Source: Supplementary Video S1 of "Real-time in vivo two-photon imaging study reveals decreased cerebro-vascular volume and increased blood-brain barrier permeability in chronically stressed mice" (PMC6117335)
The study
The authors restrain male mice 6 h per day for 3 weeks, then use two-photon microscopy in the living animal to study the brain vasculature and blood-brain barrier permeability, compared with unrestrained controls.

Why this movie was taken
It is the representative time-lapse for the barrier permeability test. Wild-type C57BL/6 mice were imaged through a thinned skull over the somatosensory cortex, in one 2D plane at pial vessels. Two dextrans were injected into the blood: first 70-kDa Texas red, then 40-kDa FITC after about 30 s of acquisition. Top row: control (CTR); bottom row: restraint stress (RS). Left column: 40-kDa; right column: 70-kDa. Colours are an intensity scale, not the dye colours; the initial red marks the area inside vessels and the initial black the area outside. Images were acquired every 1 s for 30 min; the clock is h:mm:ss. No scale bar is shown.

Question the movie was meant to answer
How does the signal of each tracer inside and outside the vessels behave over 30 min, and does it depend on tracer size or on stress?

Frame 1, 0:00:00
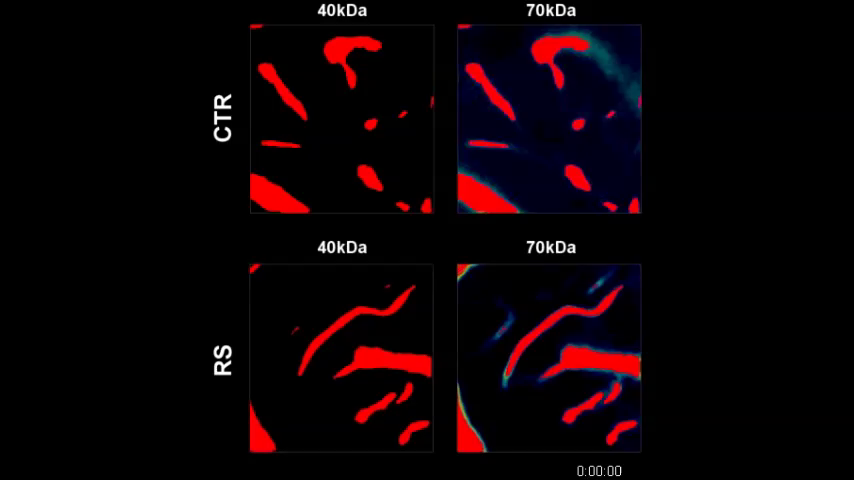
The system is the blood-brain barrier at the surface of the somatosensory cortex in living mice. Pial vessels run over the cortex, and their endothelial cells, sealed by tight junctions and doing little transcytosis, normally keep large solutes in the plasma. Mural cells support them, but they lie beside cerebrospinal fluid, so their wall is also described as a blood-cerebrospinal fluid barrier (PMC13661524). Dextrans have no dedicated carrier, so they should get out only through loosened junctions, vesicles or damaged wall. Comparing 40 with 70 kDa asks whether any leak is size-selective; comparing control with restrained mice asks whether chronic stress opens the barrier.

At the start, the 70-kDa dextran already circulates: it fills the vessel segments in both animals, while most surrounding tissue is near baseline. The faint rims and the dim band continuing from the control mouse's curved vessel are probably blur and vessel just outside the focal plane, so they are not yet evidence of leakage. The 40-kDa panels repeat the same vessel outlines over an empty exterior, but this dextran is due only after about 30 s, so the outlines most likely mark the vessel area rather than tracer in blood. The two mice have different vessel layouts, so each is best judged against its own starting state.

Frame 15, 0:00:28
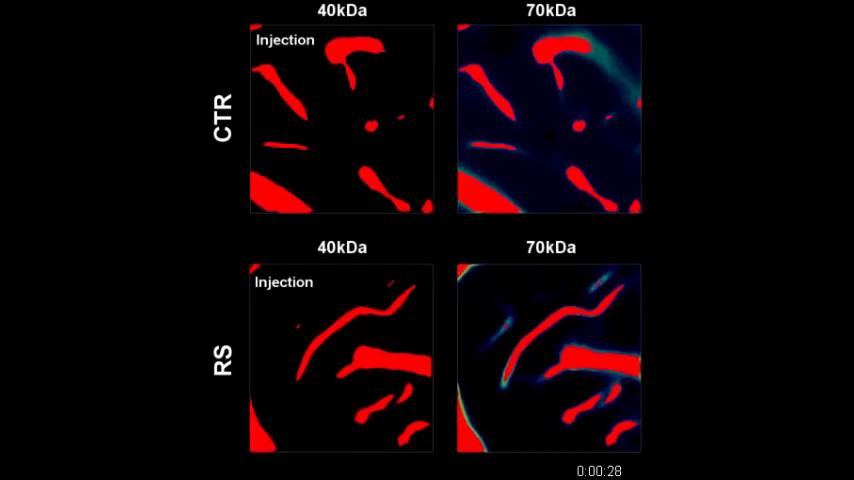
The barrier holds its baseline in both mice while the second tracer is being given. "Injection" is marked by 0:00:16, but the tissue in the 40-kDa panels is still empty at 0:00:28. These panels cannot yet show whether the dextran has reached the pial blood: their vessel outlines changed in step with the 70-kDa ones even before the mark, which supports the earlier reading that they are a mask, probably taken from the 70-kDa signal.

The circulating 70-kDa dextran shows no progressive spread from the vessels. The band beside the control mouse's curved vessel and the rims in the stressed mouse keep their extent, fitting out-of-focus plasma better than leakage, although half a minute is too short to exclude a slow leak. In the control mouse, two lower segments join, separate and rejoin. They are probably one vessel crossing the focal plane as the brain moves slightly with breathing or pulse, rather than a vessel opening or dilating.

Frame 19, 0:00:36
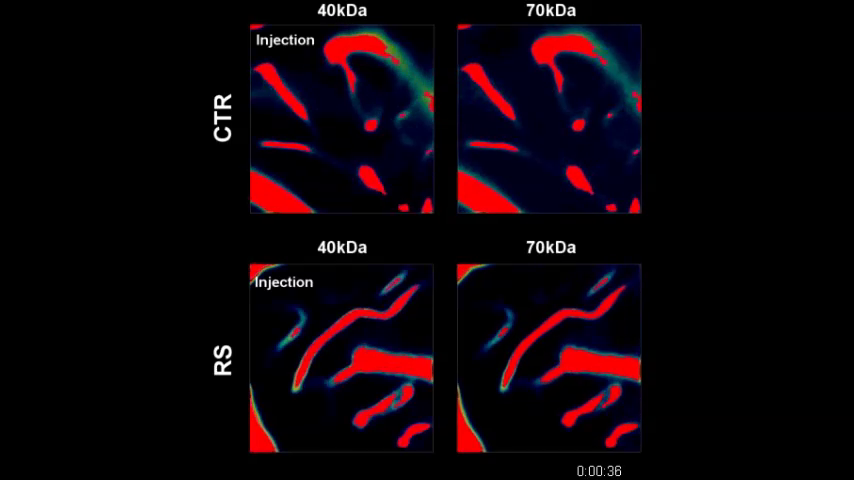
The second tracer has reached the pial circulation in both mice. In the control mouse, the 40-kDa dextran lights up the rims, the dim band beyond the curved vessel and a thin link to the small round profile, all by 0:00:32. The stressed mouse follows by 0:00:36, a lag that more likely reflects injection timing than stress. Such a sudden appearance along separate vessels fits a bolus carried by blood flow, since leakage would be expected to build up outward from the walls.

The 40-kDa pattern closely matches that of the 70-kDa dextran already circulating, which strengthens the reading of rims and band as plasma in vessels outside the focal plane. In the control mouse, the band brightens further for 40 kDa between 0:00:32 and 0:00:36, probably as the plasma concentration rises. Around the arrival in each mouse, the 70-kDa signal also steps up in rims and small vessels, and the saturated vessel area grows by about a tenth. No more 70-kDa dextran is due then, so this is probably FITC signal crossing into that channel, or vessels widening or shifting with the injected volume. Most tissue between vessels stays near baseline, so neither mouse yet shows barrier opening.

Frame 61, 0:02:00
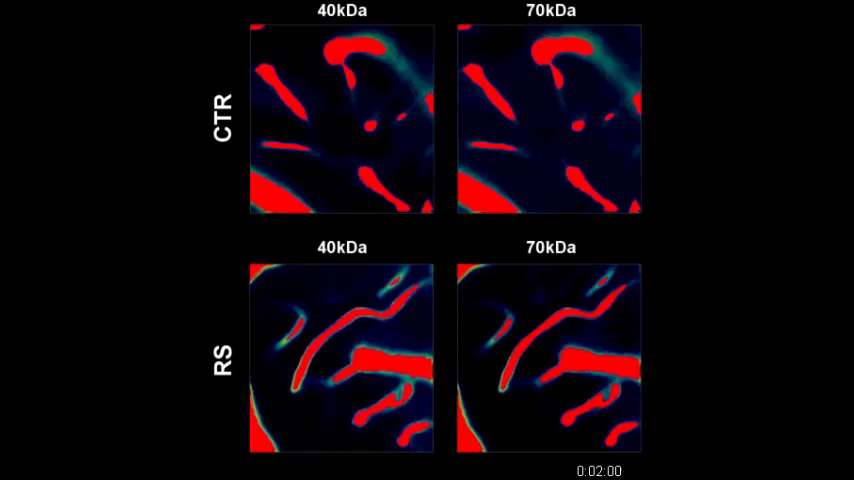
The 40-kDa bolus is passing its first peak and mixing into the circulating plasma in the control mouse. Its signal in the band beyond the curved vessel drops sharply within about 4 s of the peak at 0:00:36, and that in the thin link to the small round profile over about 24 s; both then stay low, while the 70-kDa band changes little. This rapid rise and fall is what blood flow would produce and supports reading the band as an out-of-focus vessel; leaked dextran would probably clear from tissue more slowly. Control tissue shows almost no build-up of 40-kDa dextran.

The stressed mouse begins to differ. Its 40-kDa rims persist and strengthen slightly, and by 0:01:44 to 0:02:00 a very faint haze appears in tissue beside the vessels, while the 70-kDa exterior stays near baseline. This could be the first sign of a leak that favours the smaller dextran, through loosened junctions or vesicles. However, the haze barely exceeds background, and plasma glow from out-of-focus vessels could also explain it. Continued outward spread would favour leakage.

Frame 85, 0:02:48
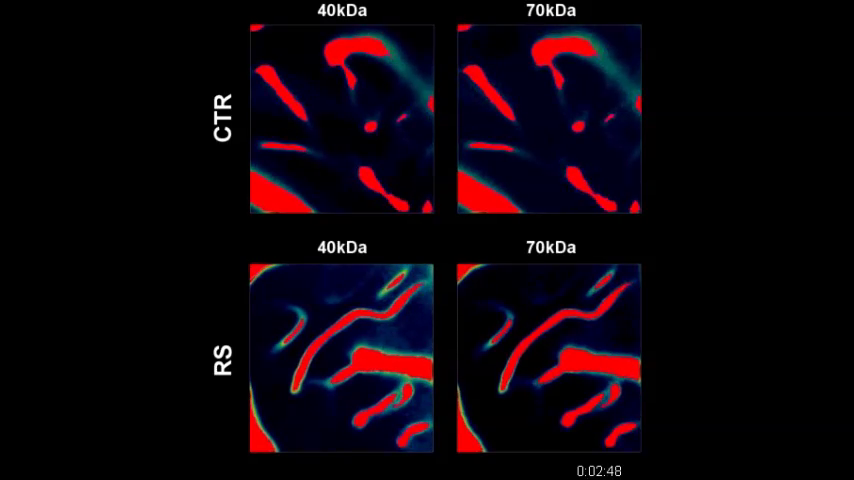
The stressed mouse's barrier now appears to be letting 40-kDa dextran out. The faint haze seen earlier strengthens gradually from about 0:02:24 and, by 0:02:48, spreads into tissue between the long curved vessel and the thick vessel below it, and around the small vessels nearby. It is patchy and strongest toward one side of the field, while tissue on the opposite side stays much darker. This suggests local leak sites, perhaps including vessels outside the plane, rather than uniform opening.

The 70-kDa dextran shows almost no matching rise, and the control mouse stays stable for both tracers. Focus drift should affect both channels, so it explains the haze poorly; a size-limited path, such as partly loosened junctions, fits better. Vesicular transport remains possible, as does glow from rising 40-kDa plasma concentration, which the saturated vessel areas would hide. The dextran could also be collecting in perivascular or subarachnoid fluid rather than among brain cells.

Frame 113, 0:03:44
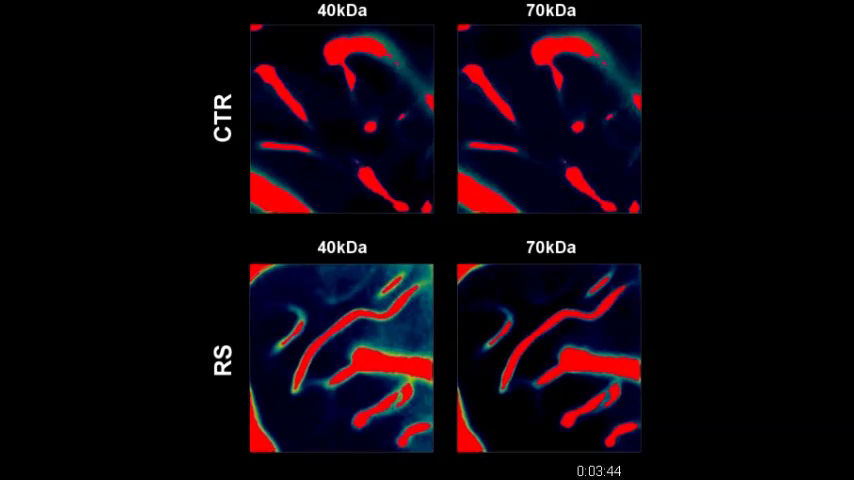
The stressed mouse keeps losing 40-kDa dextran into the space outside its vessels. The haze between the long curved vessel and the thick one brightens steadily through the interval, spreads around the lower small vessels, and now reaches tissue above the long vessel, where a faint curved outline probably marks a vessel or perivascular space outside the plane. It grades down from the side where it first appeared, and tissue on the far side stays much darker. That fits dextran entering locally, faster than it is cleared, and diffusing onward. The main source may lie beyond or below the plane.

Rising plasma dextran now explains this less well: rims around vessels on the dark side change little, while the haze climbs. The 70-kDa exterior stays near baseline, strengthening the case for size-selective passage, though different dye sensitivity could exaggerate it. The control mouse is not entirely clear: a trace of 40-kDa signal has begun to lift beside its large corner vessel and between vessels, with no matching 70-kDa change. It is far weaker than the stressed mouse's haze, and could be slight leakage or glow from plasma outside the plane.

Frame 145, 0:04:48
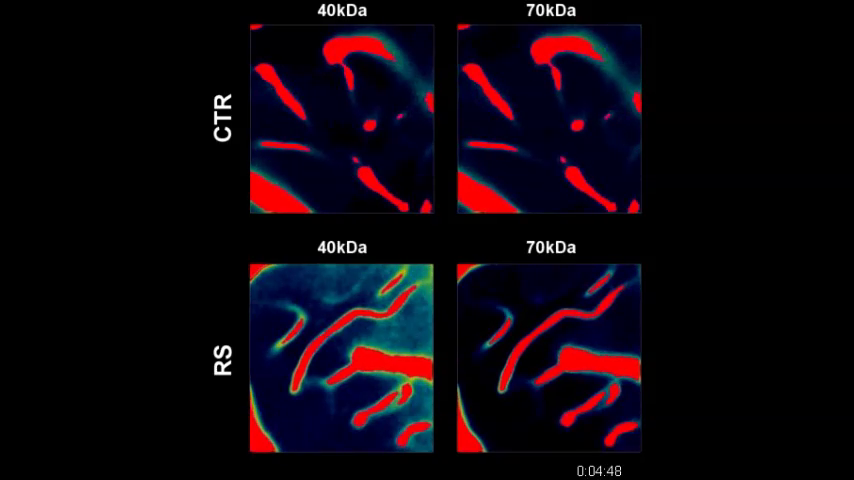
The stressed mouse's barrier continues to leak 40-kDa dextran, and the tracer is filling a wider area outside the vessels. The haze rises gradually, with no clear plateau. Above the long curved vessel it now covers most of the upper tissue, and the faint curved outline there fades into it as its surroundings brighten. Haze also deepens between the long and thick vessels and around the lower small vessels. This fits continued entry plus diffusion, or spread through perivascular or subarachnoid fluid.

The leak remains uneven: tissue along the other end of the long vessel and around the small vessel on that side stays much darker, although both carry tracer. The broad haze is not a set of halos around each vessel, so much of it probably comes from a source outside the plane.

The 70-kDa dextran stays almost confined to the vessels, still favouring size-selective passage, probably through loosened junctions, though the route is not visible. In the control mouse the trace of 40-kDa signal between vessels creeps up further, again without 70 kDa, but stays far below the stressed mouse's haze.

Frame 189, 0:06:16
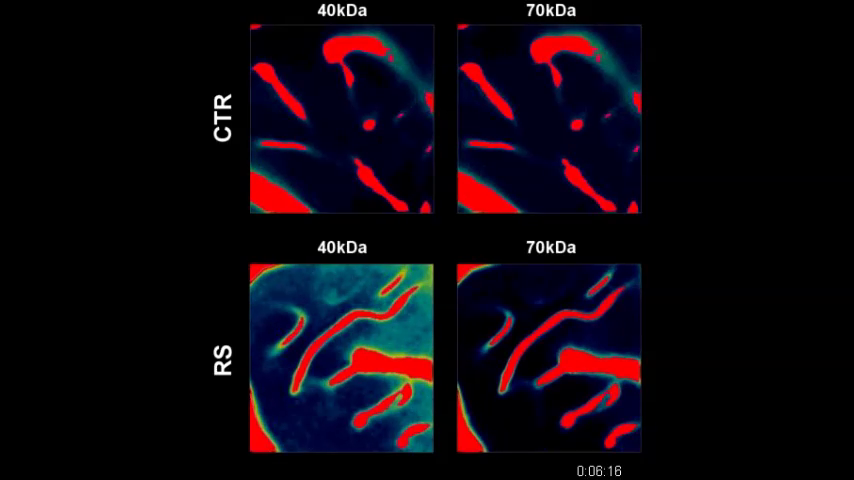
The stressed mouse's 40-kDa leak is now reaching tissue that had stayed nearly clear. Haze deepens between the long and thick vessels and, above the long vessel, extends toward the far corner and begins to surround the small far-side vessel. Lower tissue also lightens faintly and patchily. Tissue beside that small vessel and around the long vessel's lower end lags, so the gradient persists while the whole field fills: entry still exceeds clearance, and the dextran is probably spreading from earlier leak sites, although weaker local leaks could contribute.

The 70-kDa exterior carries only a trace. In other work, dextran movement through brain tissue slows with size, but spread along spaces around vessels is almost independent of it (PMC5578736). Slower spread could therefore add to the difference within tissue, but selection during entry fits the near absence of 70 kDa better, barring unequal dye detection.

The control mouse's faint 40-kDa signal keeps rising slightly, most clearly beside its large corner vessel. One segment's tip retracts, two lower profiles join and a small spot appears at the edge, alike for both tracers, as slight focus shifts would cause.

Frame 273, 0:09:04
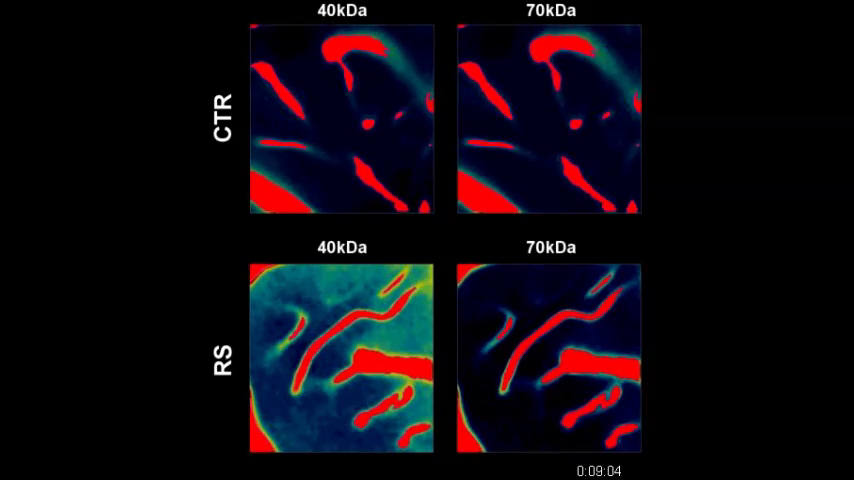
The stressed mouse's 40-kDa dextran keeps accumulating outside its vessels, but the tissue that filled first now brightens only modestly over almost three minutes, while the far-side and lower tissue that filled late climbs faster. Net entry near the source is probably slowing as the plasma-to-tissue difference shrinks, while diffusion or fluid flow carries dextran onward. In other work, 30-40-kDa dextrans are also lost in urine faster than a 62-kDa one (reviewed in PMC10000817), though saturated vessel areas hide any plasma fall here.

The darkest tissue still lies beside the small far-side vessel and along the lower end of the long vessel. Both vessels carry tracer, so their walls are probably not the main leak sites; spread from elsewhere fits better.

The stressed mouse's 70-kDa exterior shows at most a trace of rise, so passage remains strongly size-selective. The control mouse holds 70 kDa but continues to gain a very faint 40-kDa signal, seen as a weak halo beside its large corner vessel. A small leak is possible in control too, at a much lower level. Small vessels shorten or rejoin alike in both channels, again fitting focus shifts rather than constriction.

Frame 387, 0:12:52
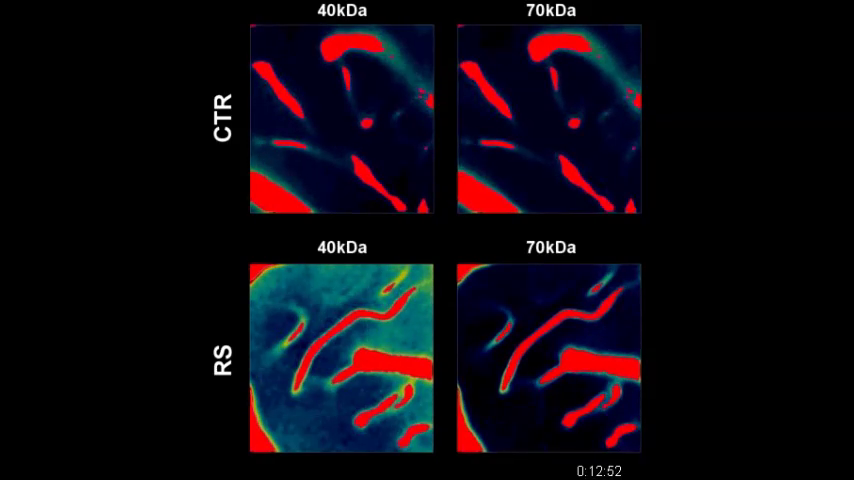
The stressed mouse's leak reaches its peak in this interval and begins to turn over. Where the 40-kDa haze started, above the long vessel and between it and the thick vessel, it tops out at about 0:10:00 and is slightly dimmer by 0:12:52. Far-side and lower tissue keeps rising until about 0:12:00. That delay of about two minutes fits dextran still spreading from the early side after the balance there has tipped. Entry is probably now matched or exceeded by diffusion out of the plane, drainage and return to blood. A peak need not mean that the barrier has resealed: a falling plasma level would also slow entry through an open path.

Pockets beside the small far-side vessel and near the lower end of the long vessel remain darkest, so the tracer is still not evenly mixed. The 70-kDa exterior carries only a trace, so the size difference persists even with more time for slow passage.

The control mouse's weak 40-kDa signal rises a little more, beside the large vessel and beyond the curved vessel, far below the stressed mouse's haze. In both mice, small segments shorten or separate identically in both channels, leaving dim plasma signal in their place, as vessels slipping out of focus would.

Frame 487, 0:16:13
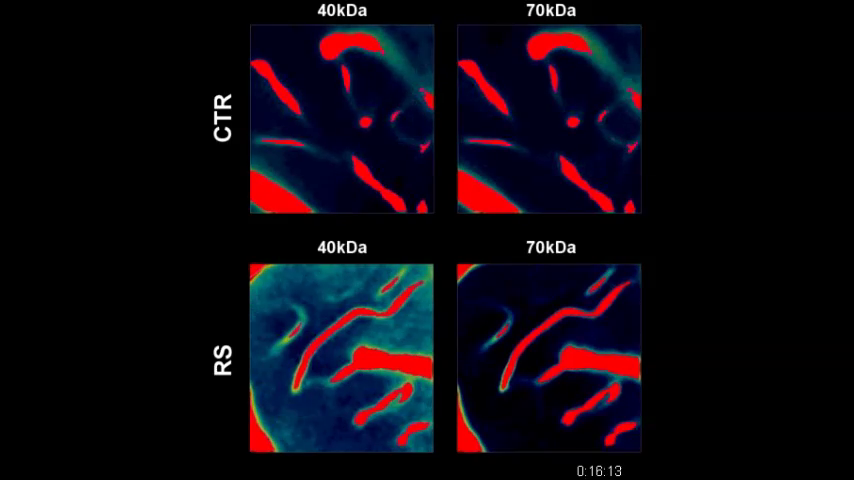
The stressed mouse's 40-kDa haze is past its peak and falls. It eases until about 0:14:33 and then dims faster to 0:16:13, most clearly between the long and thick vessels and above the long vessel, where it had been strongest. The far-side pockets remain darkest, so the gradient flattens without disappearing. A falling plasma level, for instance from kidney filtration, would reduce entry while diffusion and drainage continue. But the faint 70-kDa exterior also dips, and the upper small vessel regains more of its saturated core as the haze fades, so part of the dimming is probably the focal plane moving to a depth with less tracer. The dimming therefore does not show that the junctions have resealed; FITC bleaching could also contribute.

The 70-kDa exterior stays faint throughout, so the larger dextran shows no delayed arrival here.

In the control mouse, a small curved vessel gradually appears beside the edge in both channels. This fits a plasma-filled vessel drifting into focus, as the tissue it encloses stays unchanged. Beyond the large curved vessel's band, however, the 40-kDa signal rises more than the 70-kDa signal, which leaves room for a slight leak.

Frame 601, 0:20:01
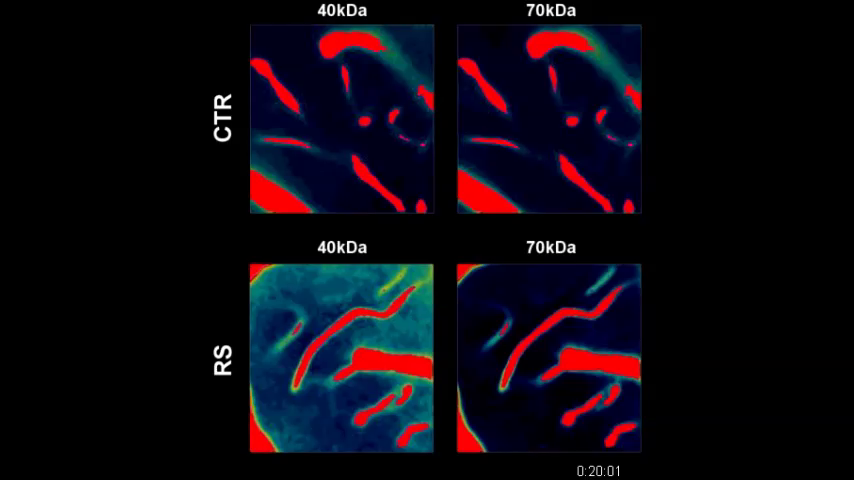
The stressed mouse's 40-kDa haze reaches a low at about 0:17:05 and then recovers part of its loss by 0:20:01, keeping its gradient toward the darker far-side pockets. While it climbs, the small vessel near the upper corner loses its saturated core in both channels, the long vessel's nearby end shortens, and the faint 70-kDa exterior rises too. Haze and small-vessel cores thus move in opposite directions, which points to the focal plane drifting between depths that hold different amounts of tracer. Much of the swing is therefore probably not a change in leakage. Over the longer run, entry and removal still look roughly balanced.

The unmasked upper vessel still shows more 40-kDa signal than the haze around it, so plasma probably remains richer in dextran than tissue and could still feed the leak.

The 70-kDa dextran remains almost confined to the vessels, keeping the size selectivity. The control mouse's faint 40-kDa signal has nearly levelled off; its small curved vessel sharpens in both channels while the tissue it encloses stays dark.

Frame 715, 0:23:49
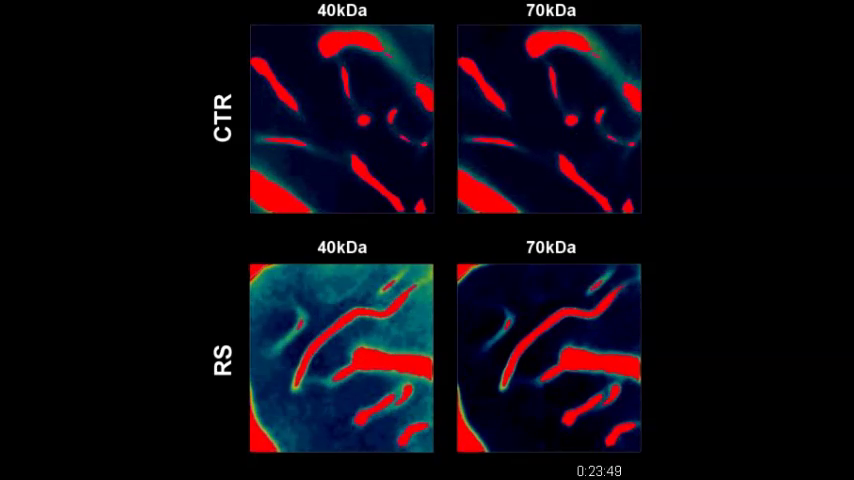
The stressed mouse's 40-kDa haze rises slightly to about 0:22:00 and then fades again by 0:23:49, staying in the same broad range, with the far-side pockets still darkest. Around that crest its two small upper vessels lose their saturated cores in both channels, then regain them as the haze fades, with dim plasma signal always left behind. The reversible, opposite changes fit a focal plane that moves in depth better than constriction, blocked flow or pulses of leakage.

Beneath these swings the leak still looks close to balanced. The persistent gradient suggests that dextran enters mainly on one side and is removed as it spreads, since a one-time leak would probably have evened out or faded by now. The rates themselves cannot be seen, and slow mixing in a confined space could also preserve the pattern.

The 70-kDa dextran still barely leaves the vessels, although it has circulated slightly longer, so time in blood does not explain the size difference. In the control mouse, the vessel at the edge broadens alike in both channels, probably from focus too, and the weak 40-kDa signal outside vessels changes little.

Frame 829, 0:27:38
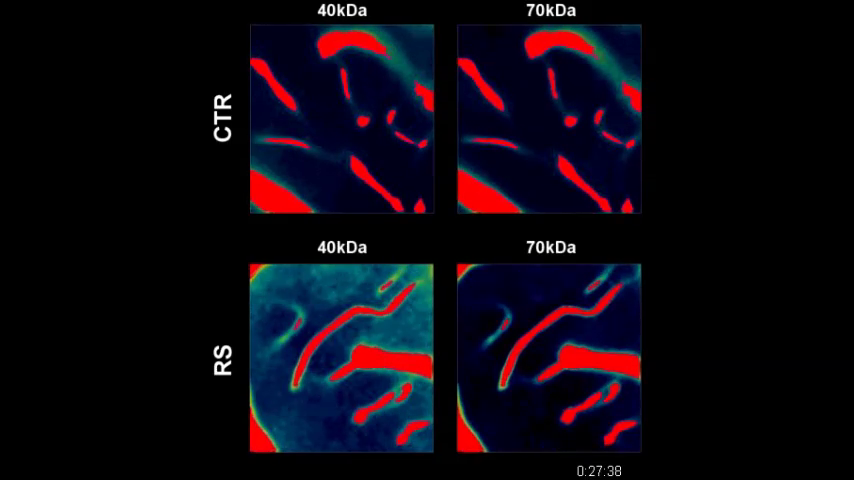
The stressed mouse's 40-kDa haze drifts down a little further over these four minutes and stays well below its peak, while the pockets beside the small far-side vessel and the long vessel's lower end are still darkest. The small upper vessels keep part of their saturated cores meanwhile, so a focal plane with less tracer may account for some of the fall. Slow net removal as plasma dextran drops is also possible. Dextran clearly remains outside the vessels, and the movie gives no direct sign that the barrier is resealing, although it cannot show whether entry itself has slowed.

The 70-kDa exterior carries a faint trace, stronger in the upper tissue where the 40-kDa haze is also strong, and slightly higher than at 0:23:49 although the 40-kDa haze is lower. Bleeding of FITC into that channel at a fixed fraction would not do this, so a small amount of the larger dextran may be getting through; passage still strongly favours the smaller tracer.

The control mouse keeps 70 kDa in and shows only its weak 40-kDa signal. Its small curved vessel shows a longer, more continuous plasma core in both channels while the tissue it encloses stays dark, so it is probably drifting further into focus rather than dilating.

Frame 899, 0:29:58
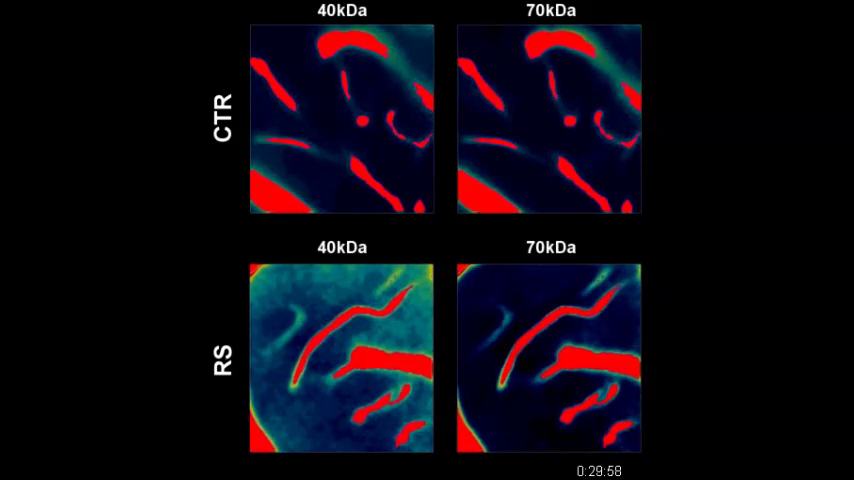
The stressed mouse ends the half hour with much 40-kDa dextran still outside its vessels and the gradient toward the darker far-side pockets intact. The haze brightens again from about 0:28:15 to 0:29:58. As it does, the far-side and upper small vessels lose their saturated cores in turn, alike in both channels but with dim plasma left, so a focal shift explains the late rise better than a fresh leak. The 70-kDa exterior also rises to its highest level of the movie, above its level at the 40-kDa peak. Some 70-kDa dextran may therefore have escaped slowly, though focus contributes and it remains far weaker than 40 kDa.

The control mouse's curved vessel joins into one continuous arc, as slow focus drift would cause. Its tissue ends with a weak 40-kDa gain, mainly beside the large corner vessel and beyond the curved vessel, and little 70 kDa.

Over 30 minutes, then, 40 kDa escapes more than 70 kDa in the stressed mouse, and far more there than in the control animal. Partly loosened junctions remain a plausible route, but the movie cannot separate them from vesicular transport, locate the source, or exclude local injury from skull thinning.

